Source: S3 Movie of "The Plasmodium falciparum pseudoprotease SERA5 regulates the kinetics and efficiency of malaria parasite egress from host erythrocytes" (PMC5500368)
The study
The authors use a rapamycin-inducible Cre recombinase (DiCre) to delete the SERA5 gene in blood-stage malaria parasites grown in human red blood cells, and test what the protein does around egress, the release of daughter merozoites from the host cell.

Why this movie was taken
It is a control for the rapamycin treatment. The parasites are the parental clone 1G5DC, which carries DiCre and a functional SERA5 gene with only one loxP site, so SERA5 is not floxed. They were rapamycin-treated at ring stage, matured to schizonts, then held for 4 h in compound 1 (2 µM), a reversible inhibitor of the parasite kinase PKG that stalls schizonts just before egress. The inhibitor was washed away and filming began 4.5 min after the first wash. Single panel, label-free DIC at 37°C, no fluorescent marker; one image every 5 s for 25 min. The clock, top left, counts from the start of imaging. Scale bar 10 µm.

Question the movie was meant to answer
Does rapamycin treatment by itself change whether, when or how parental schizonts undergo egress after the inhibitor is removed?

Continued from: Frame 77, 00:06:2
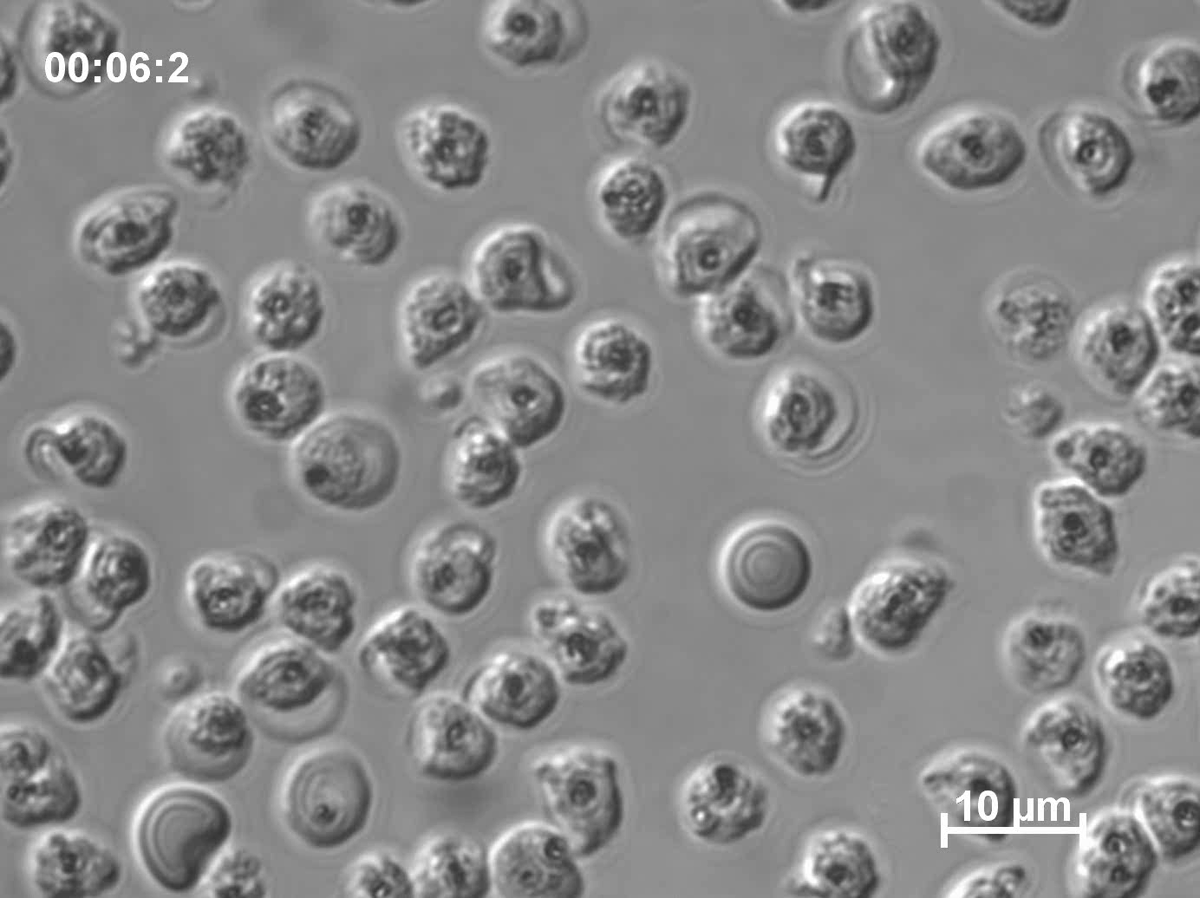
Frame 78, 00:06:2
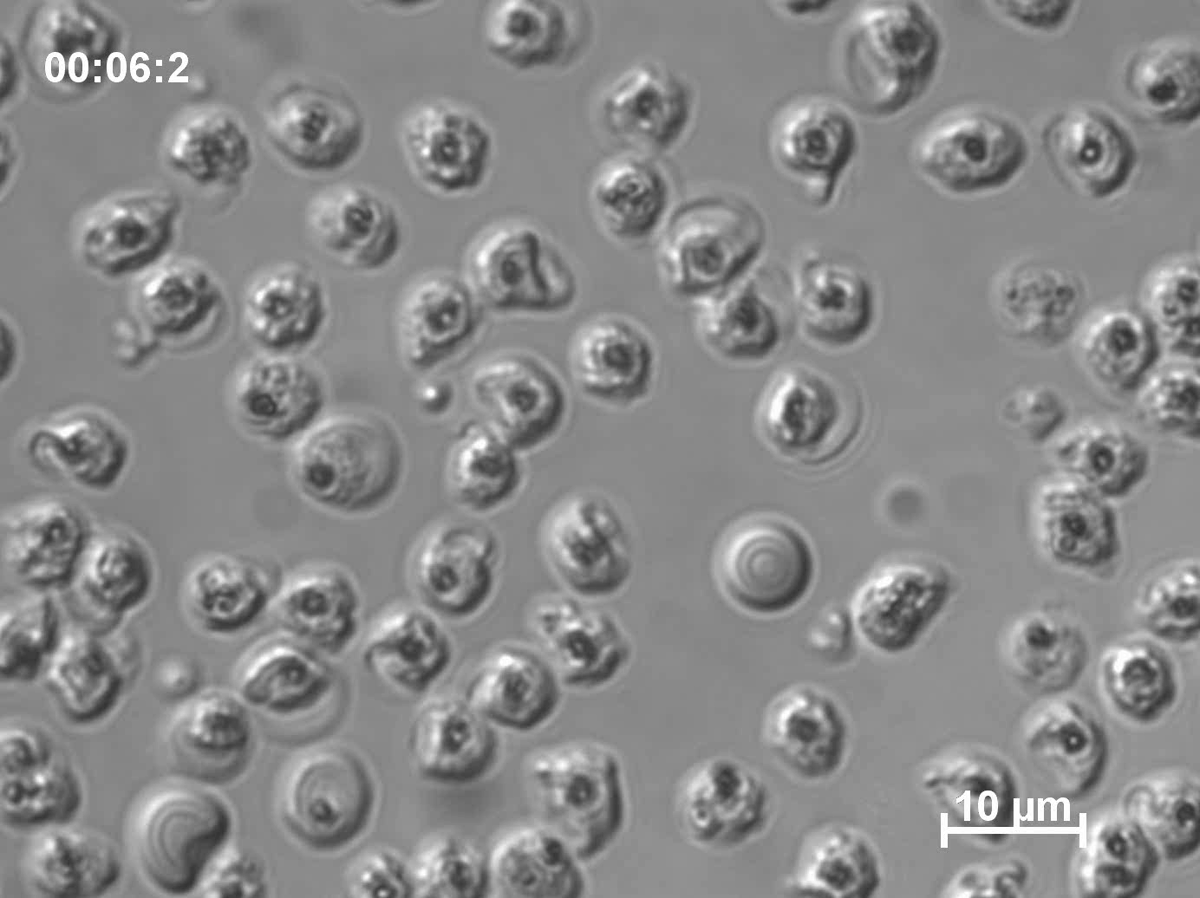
The cohort remains in the pre-rupture lag, still about 10.8 min after the first wash, as both frames fall within the same ten seconds of the clock. No schizont I can follow has opened: merozoites stay packed around haemozoin and no host has collapsed. Several crescents of host cytoplasm look fainter, but edges soften across the field at once, including on the smooth and notched red cells, so this is a focus change rather than loss of host contents.

A blurred, rounded body now lies in open medium near the smooth red cell. It is probably the faint shadow that was beside the adjacent granular schizont, drifting above the focal plane. That schizont keeps its outline and contents, so nothing suggests it released the body.

The loose cluster that arrived from the right has shifted slightly and its dark granules look rearranged, consistent with passive turning; I said it had come to rest, but it is not firmly settled.

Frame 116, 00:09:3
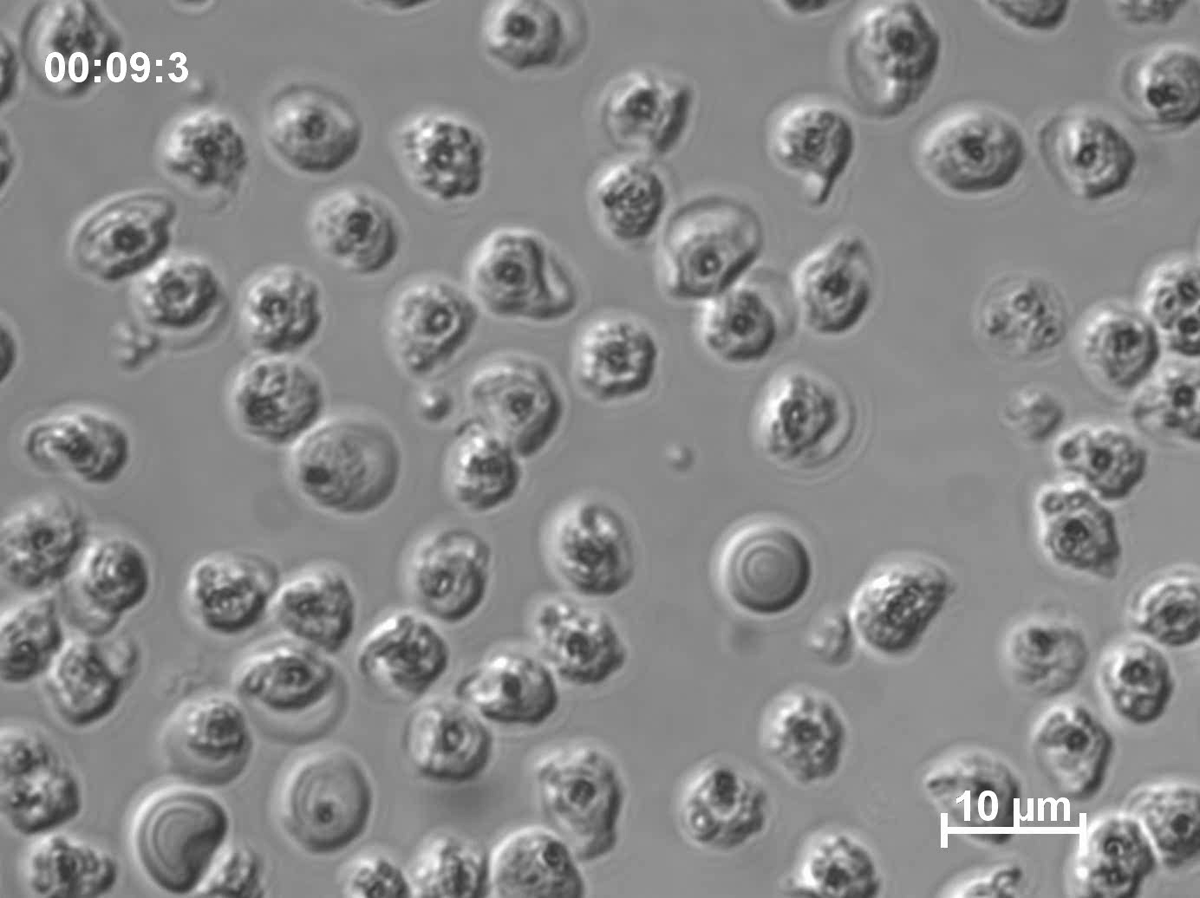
The cohort is still held inside intact hosts about 14 min after the first wash, with no merozoite scatter or collapse in any schizont I can follow. The delay so far fits the time needed for PKG recovery, SUB1 discharge and substrate cleavage, and rapamycin has not caused premature egress in these parental parasites.

In a few schizonts, including one below and to the left of the central overlapping pair of parasitised cells, merozoites now stand out as lobes around the haemozoin. In other work, schizonts take on a lobed 'flower' form in roughly the last 10 min before egress, as the vacuole swells and the host cytoplasm shrinks (PMC3564835). Rolling or a focus change could look the same here, and many others show no such change.

The schizont just right of the central pair swings its spur about for over a minute. It becomes a dark, knobbed stalk by about 8.5 min on the clock, then disappears as the host turns and looks elongated, its parasite still enclosed. Reorientation of a host membrane fold remains likelier than egress. Small bodies pass several schizonts and the smooth red cell without lasting attachment or invasion, so these contacts again look passive.

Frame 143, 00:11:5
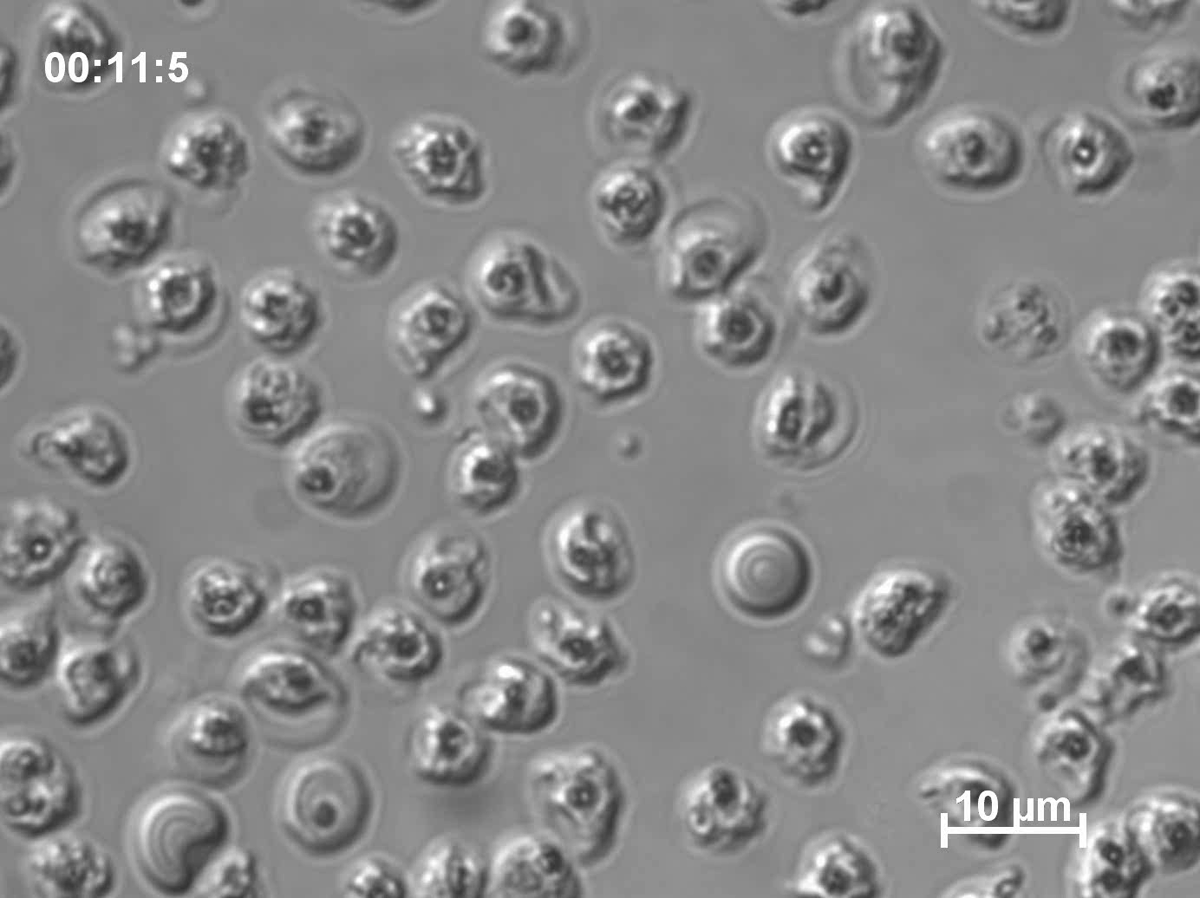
The first schizont in view is opening, about 16 min after the first wash. On the right, a schizont beside the pale, smooth-rimmed parasitised cell keeps a compact oval outline until about 11.2 min on the clock. Within one 5 s frame it becomes smaller, rounder and lobed, and two or three merozoite-sized bodies appear beside it. It holds that granular form for about 25 s, then at 11.8 min it loses its outline and spills into a ragged cluster. A few merozoites leaving before the rest fits a sequence known from other work, in which swelling releases one or two and elastic membrane forces expel the others (PMC3117855). The first bodies could be drifting debris, but their arrival in the same frame as the schizont's change makes a small opening likelier. So long a wait followed by so quick a change fits slow upstream work by PKG and SUB1, then abrupt failure of the red cell membrane.

The rest of the cohort stays enclosed. An elongated schizont near the upper left has become rounder and stayed so for about a minute, possibly vacuole rounding or swelling before rupture, although rolling could look similar. Rapamycin evidently has not blocked the final step in this first parental cell.

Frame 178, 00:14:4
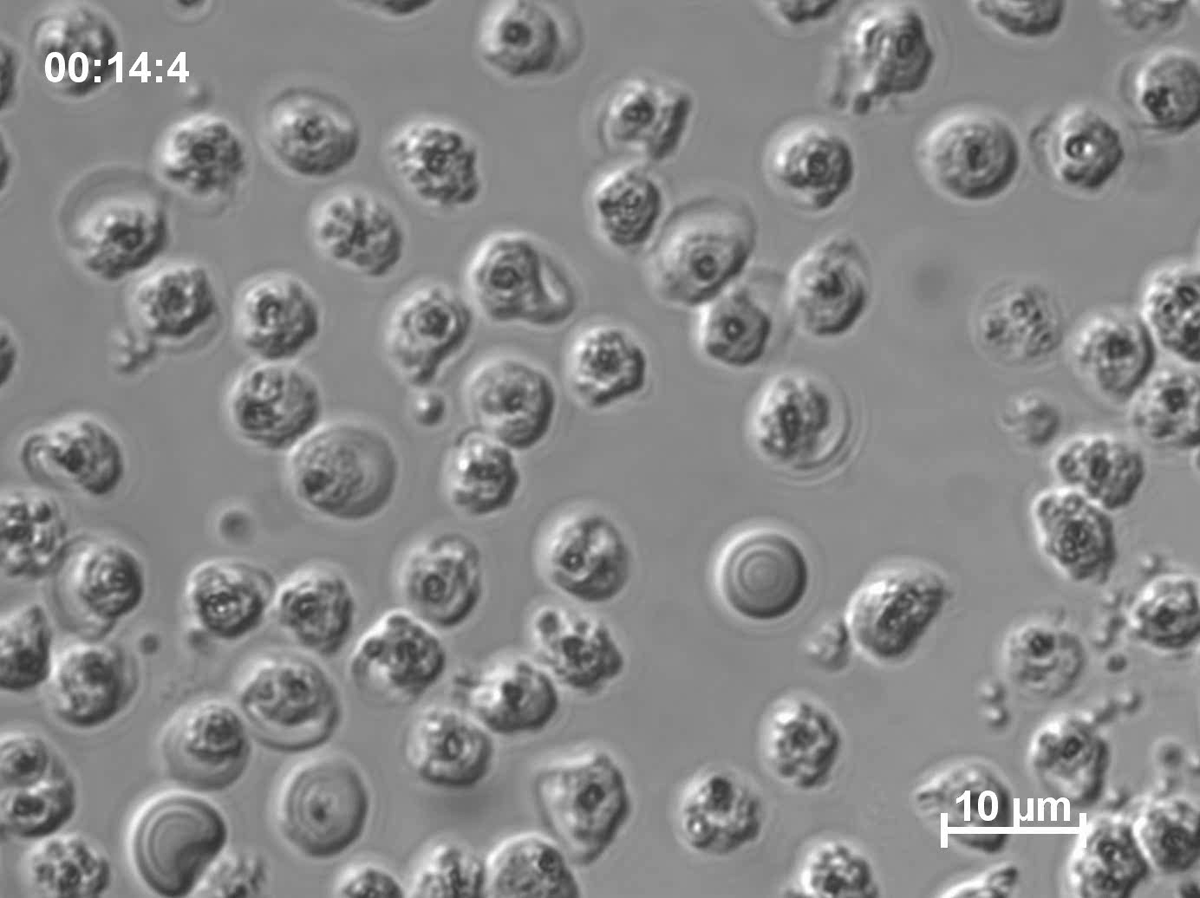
Egress of the right-hand schizont is now clear, about 19 min after the first wash. Between 11.8 and 12.2 min on the clock, its ragged cluster becomes separate merozoite-sized bodies scattered among neighbouring cells, and no compact parasite remains at its former site. The scatter then largely stops. Speed at the start fits stored membrane tension released on rupture. From other work, SUB1-activated SERA6 cuts spectrin in the host cytoskeleton to allow this (PMC8167364). Many of the bodies linger beside neighbours, but none visibly invades.

Others may be nearing rupture. The hooked-tail host draws in its tail and becomes rounder, as does the oval schizont to its right, which fits pre-egress rounding better than rolling alone. In the large schizont near the top, the smooth host crescent breaks into a row of beads between about 12.5 and 13.5 min, while the parasite stays compact. The host membrane has probably vesiculated around a parasite that has not released merozoites. The upper-left schizont's broad crescent turns pale, perhaps as host contents leak. Crisper merozoites elsewhere partly reflect focus. Rapamycin therefore does not prevent explosive release, though the cohort is less synchronous than I expected.

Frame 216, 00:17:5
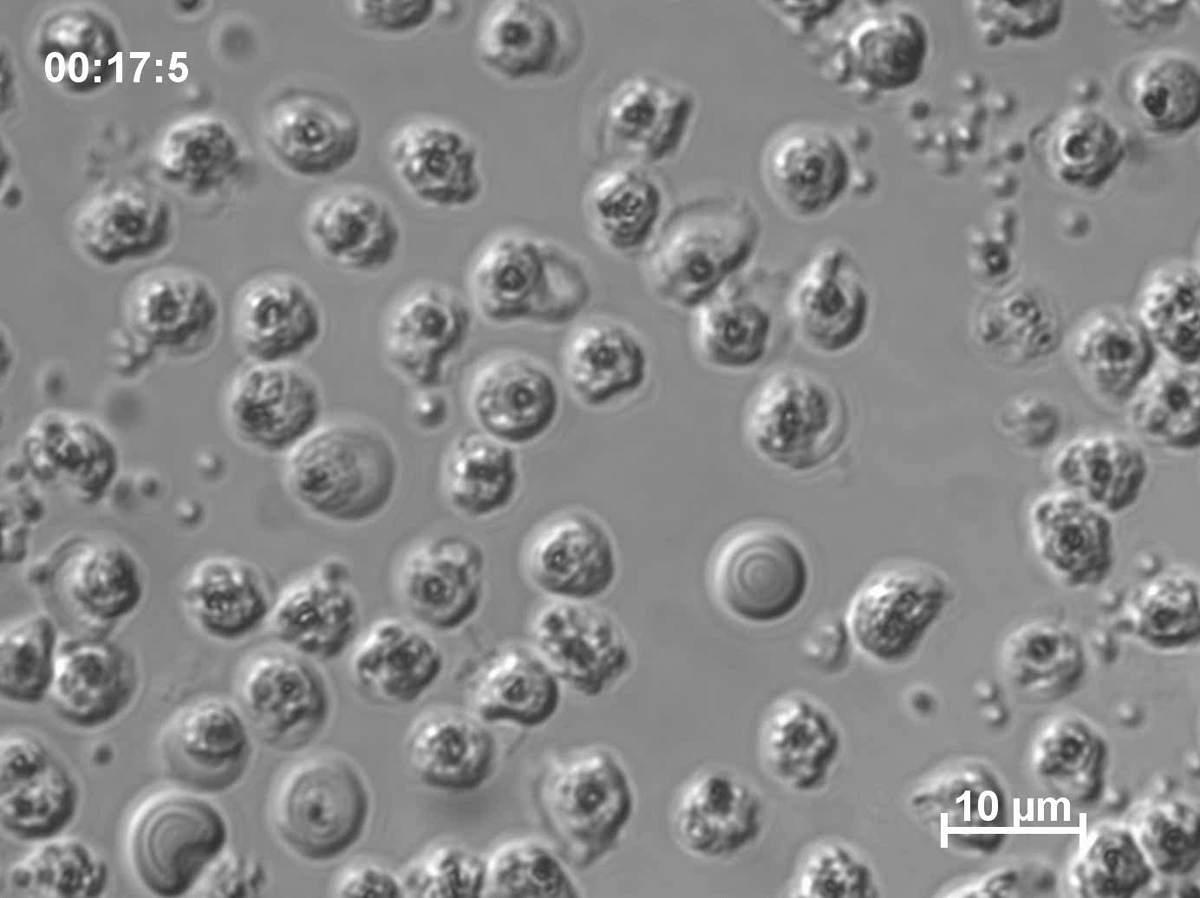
Egress is now spreading: two more schizonts release merozoites in this interval, which ends about 22 min after the first wash. At the left edge, a schizont whose merozoites already stood out separately disperses at about 15.7 min on the clock. Near the top right, the cell I saw rounding stays smooth until 16.3 min. Five seconds later it is an open cluster with a couple of merozoites already outside; the rest hold together for about 50 s and have scattered by 17.7 min. That supports rounding as a pre-rupture state, then sudden membrane failure and slower spreading. No invasion is visible.

In the upper-left schizont, the pale, broad host crescent breaks into a row of small beads within half a minute and fades, while the parasite stays compact. The red cell membrane has probably vesiculated without releasing merozoites, as it did in the large schizont near the top, whose beads now cluster beside a rounder, still compact parasite. From other work, the host cytoplasm shrinks and its membrane becomes porous before rupture (PMC3564835), so both cells may be in that late stage. Another schizont, lower left, loses its crescent and turns coarsely granular, perhaps from vacuole swelling.

Rapamycin-treated parental parasites are evidently egressing, though still asynchronously.

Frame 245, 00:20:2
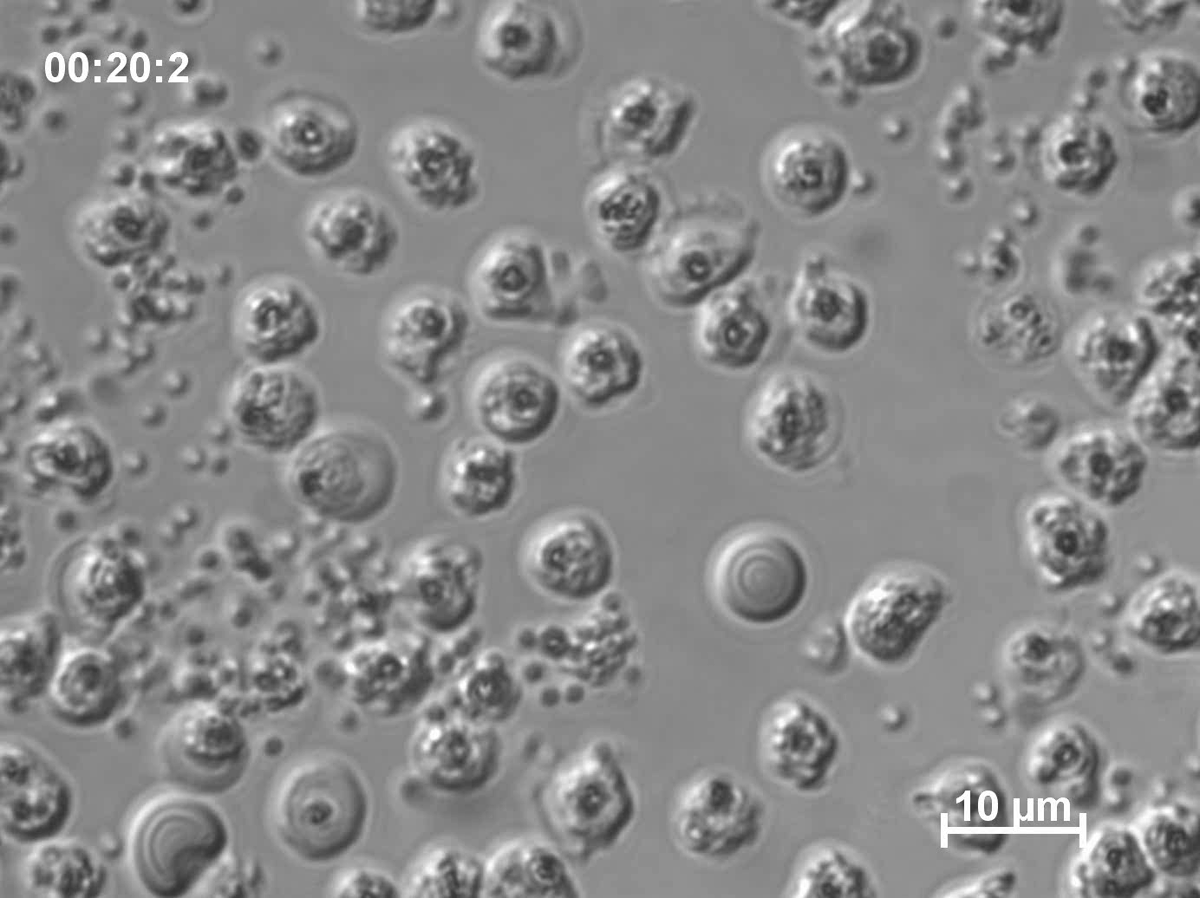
Egress has moved from isolated events to a burst: at least eight schizonts release merozoites by about 25 min after the first wash, nearly all in the left half of the field, with one at the right edge. Two upper-left schizonts open at about 18.0 min on the clock. In the lower-left group, one cell loosens in the same few seconds, then others follow at about 18.4, 18.7, 19.2 and 20.3 min. The immediate neighbour of the first is a lobed cluster by 18.5 min, holds together for a minute, and has scattered by 19.7. This repeats the slow preparation and abrupt rupture seen earlier, and shows better synchrony than I credited. Contact with a bursting neighbour might hasten rupture, but similar maturity would also explain the sequence, and some cells lying among the open ones stay closed. One lower-left schizont opens into a ball of merozoites that remains together.

Host crescents break up in two central parasitised cells. One, left of the overlapping pair, beads within half a minute of 18 min and is left with detached fragments; the upper cell of the pair gains a fringe of beads. The crescent of the large schizont below them thins. All three parasites stay compact, so host membranes are probably collapsing and vesiculating before, or without, merozoite dispersal.

Merozoites collect beside already infected cells; I see no invasion. Rapamycin clearly permits efficient release in these SERA5-positive parasites.

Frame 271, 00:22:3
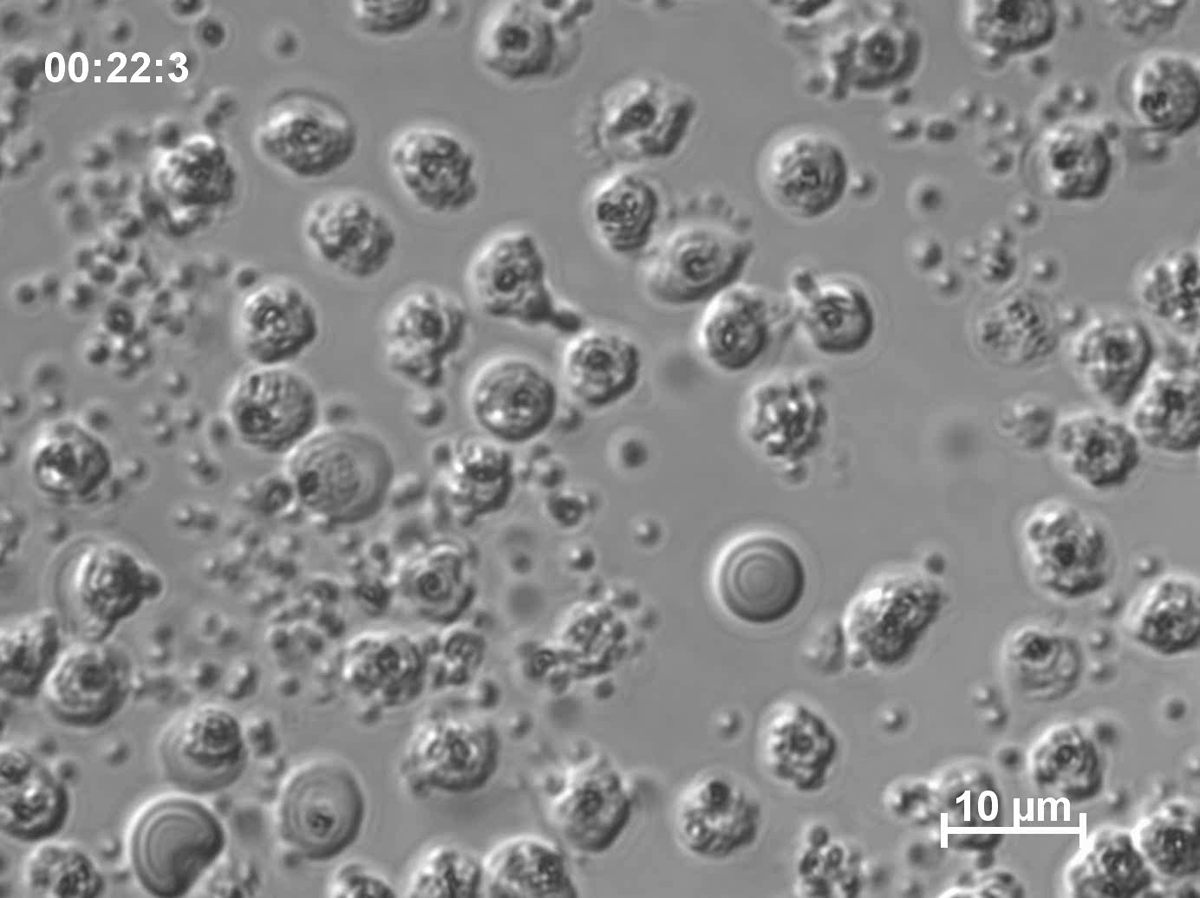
The egress burst continues, with at least four more schizonts opening by about 27 min after the first wash. Above the lower-left clusters, one schizont stays smooth and round until 20.7 min on the clock, yet 5 s later it is open and soon a scattered set of merozoites. In the upper left, the parasite whose host crescent beaded earlier stays compact past 21.7 min, then disperses within half a minute. In this cell, visible host membrane break-up preceded merozoite release by about 6.5 min, close to the time from other work for pre-egress shape changes (6.8 min, PMC3564835). A schizont at the lower edge also becomes a loose cluster, at about 20.6 min. The abrupt onset again fits sudden red cell membrane failure after hidden preparation.

Host membrane behaviour still varies. The fringe on the upper cell of the central overlapping pair is now a distinct arc of beads, supporting vesiculation, while the fragments beside the cell to its left draw out into a dark strand. The large schizont below them opens at about 22.2 min: its outline vanishes and separate merozoites stand out, but they stay together.

Merozoites crowd the large, smooth infected cell, but I see none enter. Continued efficient release of merozoites argues against rapamycin alone blocking egress.

